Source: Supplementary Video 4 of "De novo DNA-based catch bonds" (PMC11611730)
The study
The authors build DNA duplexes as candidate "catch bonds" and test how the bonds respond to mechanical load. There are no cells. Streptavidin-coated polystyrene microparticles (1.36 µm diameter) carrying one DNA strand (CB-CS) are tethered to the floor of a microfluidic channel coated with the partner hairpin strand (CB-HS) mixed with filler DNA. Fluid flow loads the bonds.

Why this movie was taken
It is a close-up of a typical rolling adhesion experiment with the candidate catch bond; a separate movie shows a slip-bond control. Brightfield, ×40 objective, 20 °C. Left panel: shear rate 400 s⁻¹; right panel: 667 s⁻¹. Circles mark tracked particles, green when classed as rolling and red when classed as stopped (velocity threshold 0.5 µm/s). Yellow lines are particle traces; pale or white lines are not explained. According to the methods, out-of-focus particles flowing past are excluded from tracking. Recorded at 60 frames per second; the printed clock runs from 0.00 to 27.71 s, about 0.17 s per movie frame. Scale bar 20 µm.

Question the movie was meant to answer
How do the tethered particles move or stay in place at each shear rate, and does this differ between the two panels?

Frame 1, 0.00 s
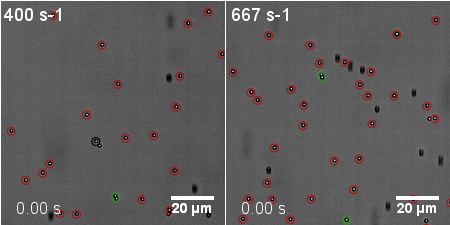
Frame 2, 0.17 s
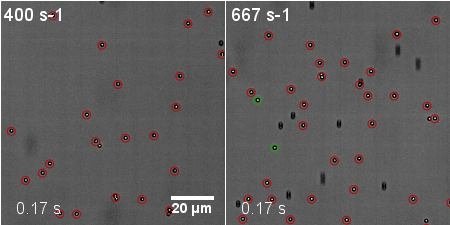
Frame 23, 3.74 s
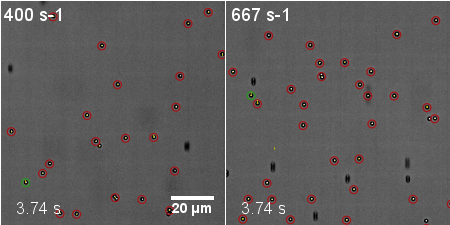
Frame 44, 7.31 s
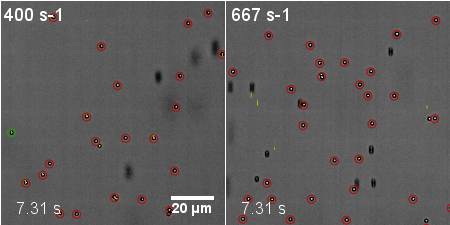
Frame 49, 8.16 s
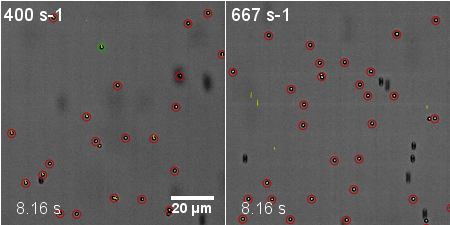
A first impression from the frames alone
Losses under the stronger flow are front-loaded: four movers gone by 4.93 s, then none from the other 28 for over 22 s. Seen: four rolling-classed or hopping particles vanish between about 0.5 and 4.93 s, the edge creeper leaves view by 16.15 s, and 28 hold without resolvable travel. If all particles shared one constant loss rate, losses should spread over the movie. Inference: either the field holds two kinds of contact (few versus many bonds, or specific versus stuck), or the bonds were still adapting to a recent flow change when recording began. The second would be a time-dependent strengthening under load, which a comparison of speeds at fixed shear would miss. The loss count is small.

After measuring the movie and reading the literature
Creeping beads wash off early; fixed beads stay
In one view under the stronger flow, four of 33 beads let go within five seconds, three of them clearly creeping beforehand, while 28 beads that were already still stayed put, most simply because the loosely held beads ran out and not because bonds strengthened during the film.

Under the stronger flow, do bonds toughen as the film runs, or do the loosely held beads simply leave first? The deciding tests cannot be made from these files: time since flow onset, bonds per bead, and a second field at 667 s⁻¹ are missing.

The first reader saw correctly that losses stop early. Four of 33 beads disappear, at 0.68, 3.91, 4.76 and 4.93 s, and the beads themselves are gone. A search of all tracks finds the same four. A fifth bead slides out of the cropped edge and says nothing about detachment. Twenty-eight stay to the end.

What separates the groups is motion. Three of the lost beads crept 0.75 to 2.1 µm; the first moved only about 0.3 µm, and short shifts of that order occur at some time in 9 of 28 survivor tracks. The survivors were still from the first second. Loss from movers gives p=1.2e-4, or 0.018 under the strictest counting. Once the movers are gone, losses must stop, so a plateau is no sign that the bonds changed.

Strengthening during the film predicts beads that creep and then arrest. None of the 28 does, and creepers at 400 s⁻¹ do not slow down. Sorting or strengthening before the first frame remains possible, because the wait is not stated. A collision is possible for the third bead, which has two passing objects beside it in its last frame; survivors had close passes in 310 of 4,592 bead-frames without loss.

The source paper already holds the general result: for slip bonds, its supplement plots a fast drop and then a plateau in survival after flow onset, and blames patchy bond density. Antibody-coated microspheres also show non-exponential loss, modelled as bond strengthening. What is left is a small catch-bond instance, in one field.

One point merits a count in the full data. Creeping catch-bond beads were lost four times in 30 mover-seconds at 667 s⁻¹ and not in 241 s at 400 s⁻¹. A slip-bond bead at 667 s⁻¹ appears to hop and be caught again. If rollers leave and still beads remain, the rolling fraction falls partly by selection. Against this, the paper's catch-bond particle numbers do not fall up to 667 s⁻¹, although they collapse above it. Counting detachments from flow onset, separately for rolling and stopped beads, would decide it.

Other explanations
1. Bonds strengthening during the recording: about 10%. Against: 0 of 28 survivors creeps and then arrests; nine 400 s⁻¹ creepers keep their speed (quarter means 0.11, 0.16, 0.15, 0.14 µm/s); flow was stabilised before filming. Not excluded: strengthening or sorting finished before clock 0.
2. Collision: about 10% for C (and the C-D pair). Against my reading: two flowing objects lie within 15 px of C in its last frame. None is near A, B or D in their last frames; one is near A's empty site in the next frame. Survivors had an object that close in 310 of 4,592 bead-frames (6.8%) with 0 losses. Movie frames skip most passages, so unseen hits remain possible.
3. Non-specific sticking of the survivors: cannot be separated here. Filler-only floor lets beads move fast at 16 s⁻¹, which argues against general sticking only.
4. Chance with one common loss rate: about 5%; p=0.001 from timing, post hoc, small count.
5. Tracking dropout, focus loss or splice: excluded for the four.

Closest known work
PMC11611730 (source, opened): nearest. Its Supplementary Fig. 2a has fast-then-flat loss under constant flow, blamed on bond-density variation. Differs: 15-nt slip bonds, larger beads, lower target density, clock tied to flow onset. Left as new: the same pattern in one catch-bond field at 667 s⁻¹, with the losses falling on creeping beads.
PMC3443103 (opened, passages read): microsphere arrests in flow dissociate more slowly with time after arrest, modelled as bond strengthening; non-specific arrests also do so. Differs: antibody/ICAM-1, one or two bonds, clock from arrest, 9-31 s⁻¹.
PMC7013535 (not opened, abstract in search): model of catch-bond rolling with critical shear rates for detachment.

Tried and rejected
Circle linking duplicated tracks near close pairs, so dark bead rings were tracked instead. Ring tracks still fragment, so ends were checked for a bead in the next three frames. My first filter hid short tracks in the slip movie; without it, the 667 s⁻¹ slip panel gives four in-field track ends, all along one lane at x 117-121. The pictures show a bead there at successive positions down to the border, most simply one bead hopping. My earlier claim that slip rollers are simply never lost in view is therefore narrowed: identity across the hops is inferred. Bright-centre intensity failed as a presence test under yellow traces. Ten 400 s⁻¹ movers was an assumption; the measured number is nine long creepers. Literature searches found nothing closer.

